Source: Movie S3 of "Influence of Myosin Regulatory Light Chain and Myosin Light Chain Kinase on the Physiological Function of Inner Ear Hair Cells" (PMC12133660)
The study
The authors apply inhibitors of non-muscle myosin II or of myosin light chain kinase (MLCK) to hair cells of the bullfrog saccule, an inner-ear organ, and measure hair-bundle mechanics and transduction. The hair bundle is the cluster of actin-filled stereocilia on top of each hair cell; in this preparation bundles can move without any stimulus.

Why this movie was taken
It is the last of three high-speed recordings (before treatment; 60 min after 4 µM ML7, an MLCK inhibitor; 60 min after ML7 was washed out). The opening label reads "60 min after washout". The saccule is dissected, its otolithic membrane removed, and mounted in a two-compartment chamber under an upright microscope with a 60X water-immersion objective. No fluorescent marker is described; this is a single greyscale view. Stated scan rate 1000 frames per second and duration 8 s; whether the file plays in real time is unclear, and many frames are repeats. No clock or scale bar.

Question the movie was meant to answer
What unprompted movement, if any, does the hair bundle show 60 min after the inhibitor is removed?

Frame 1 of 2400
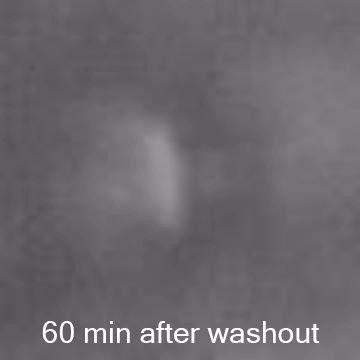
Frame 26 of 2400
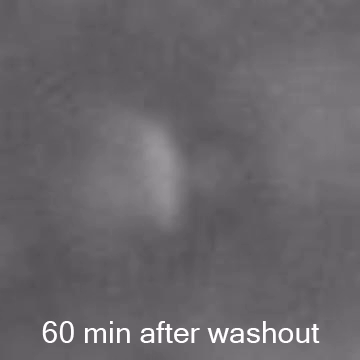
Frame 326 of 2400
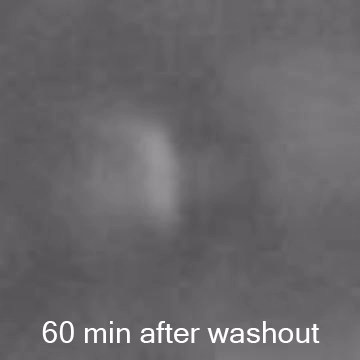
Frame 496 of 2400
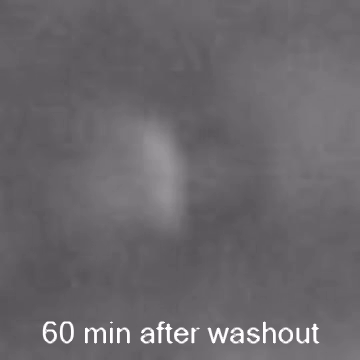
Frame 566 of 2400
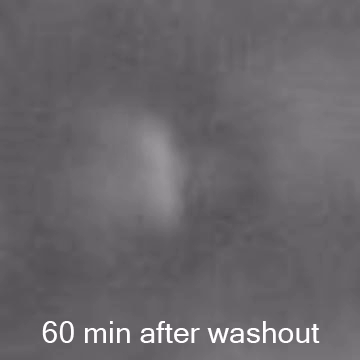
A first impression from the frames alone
ML7 and washout may act mainly on how long the bundle stays outward, leaving stroke size and the inward stay less affected. This uses the companion figures quoted in the summary and assumes equal file lengths and time bases. The average inward stay is then roughly 90 frames before treatment, 64 under ML7 (three visits sharing 8% of the time) and 65 here. The average outward stay is about 30, then several hundred, then about 74. The outward side, presumably the open-channel side, thus changes more than tenfold, while the inward stay changes by less than half and the stroke stays similar. This points to the step that ends the open phase (calcium-driven motor slip or channel reclosure, or a tension offset that stabilises the open state) more than to loss of motor climbing or of gating. A change in apical actin tension that shifts the operating point could do the same. There is one recording per condition, apparently of the same bundle, and only three inward visits under ML7.

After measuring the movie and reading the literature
Kinase blocker prolongs the bundle's outward stays
In one frog hair bundle, blocking the enzyme MLCK stretched the outward stays more than tenfold while the stroke stayed the same and the inward stays grew somewhat shorter, a pattern the paper already plots and explains as failure of the motor step that ends the open phase.

A frog saccular hair bundle flips between an inward position, where transduction channels are thought to be mostly closed, and an outward one, where they are thought to be mostly open. The first reader proposed that the MLCK blocker ML7 mainly lengthens the outward stay. Tracking all six movies supports this for the one ML7 series filmed.

The test that would show the cause, a steady force offset with current recording, cannot be done here. What is seen: before drug, inward stays average 88 frames (n=19) and outward stays 33 (n=20). Under ML7 the two complete outward stays are 472 and 608 frames, and three inward visits average 59. After washout the averages are 64 inward and 75 outward, 17 each. All 17 outward stays at washout exceed the longest before drug. Stroke is 4.2, 4.6 and 4.4 pixels. Five scoring settings agree in direction, and the arrested peptide movie gives no false strokes.

The selectivity is not perfect. Inward stays at washout are shorter than before drug at every setting (0.66-0.83 of control), and three visits are too few to call the inward stay unchanged under drug. In the peptide 18 series the inward stay does hold at washout (0.94-0.99) while the outward one lengthens 1.4- to 1.8-fold.

A bundle that had lost motor climbing should linger inward; this one does not. The change lies in leaving the outward phase, but slower motor slip and a steady outward bias both fit, and shorter inward stays suit a bias. Softening alone is less likely: blebbistatin softens bundles without arresting them, and stiffness recovers within 30 min of washout. Stroke is not always preserved: dips look smaller in the photodiode traces and vanish in Movie 5.

The paper holds most of this already. Fig. 3B and C plot long outward plateaus with brief dips; the text says bundles froze in the positive direction; the Discussion and Fig. 7 propose reduced myosin-1c sliding, the very step the reader named. Fig. S4B, which by its legend plots these movies, could not be displayed. Fig. 4 shows open probability rising without recovery after ML7.

What remains is a dwell-time count in one series per drug. The nearest other opened paper, PMC3591416, ties quiescence to offset and calcium; the most relevant dwell paper I know was not open. Interest is low.

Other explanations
1. Operating-point or tension bias stabilising the open state, slip unchanged (0.35). For: outward longer with inward shorter; offset with quiescence is known after overstimulation. Against: nothing decisive; needs the fibre-offset test.
2. Softer bundle alone (0.1). For: 60 min of 2 µM ML7 lowers stiffness to 58% of control. Against: blebbistatin also softens the bundle but neither arrests it nor changes resting open probability; ML7 stiffness recovers within 30 min of washout, while outward stays remain long at 60 min. These are different cells and doses.
3. Loss of motor climbing (0.05). Against: inward stays are not prolonged and the bundle parks outward.
4. Loss of gating compliance (0.1). Against: stroke kept in Movies 2 and 3. For: reduced dips in Fig. 3B and C, full arrest in Movie 5.
5. Run-down or time drift (0.1 as whole cause; more as part of the washout residue). Against: the paper says DMSO caused no changes in each experiment, data not shown; near arrest and return follow the drug and recur with peptide 18. For: open probability keeps rising during ML7 washout.
6. Tracking, threshold or file-length artefact (<0.03): equal files, five settings agree, Movie 5 null.
Rivals overlap and need not sum to one.

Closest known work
PMC12133660 (source, opened): nearest of all; same kind of trace, same freezing direction, same slip hypothesis; no separate dwell measures in what I read.
PMC3591416 (opened, passages): nearest other paper. Bullfrog saccular bundles become quiescent after large positive deflection, with offset and calcium as control parameters. Same: reversible quiescence linked to offset and motor slip. Differs: mechanical cause, no MLCK drug, no dwell split by side in the passages read.
PMC2966443, PMC3313926, PMC12800259 (opened, passages): efferent or load effects on bundle motion; no open/closed dwell measure in the passages read.
PMC3317649 (abstract only): MLCK deletion in mouse inner hair cells raises thresholds.
PMC3145268 and PMC6772778: not in the open collection; leads only.
Left as new: only the numbers for inward against outward dwell, in one bundle series per drug.

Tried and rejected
File-length mismatch: rejected. Threshold dependence: five settings agree in direction, though absolute dwells shift. Noise transitions: none in Movie 5. Claim that the inward stay is unchanged: dropped for ML7, since it shortens significantly at washout and n=3 under drug is too few. Strong trends within a file or strongly linked cycles: not seen in the ML7 series. Outward creep in Movie 1 (-2 px) as a sign of fast slip: not used, stays of about 8 kept frames mix plateau and transition. 'No vehicle control': my earlier wording, corrected; DMSO is reported as without effect, data not shown. Digitising Fig. 3: not done, too coarse; judged by eye. Fig. 3E-G time bar reads 50 ms, not compared with the movies.

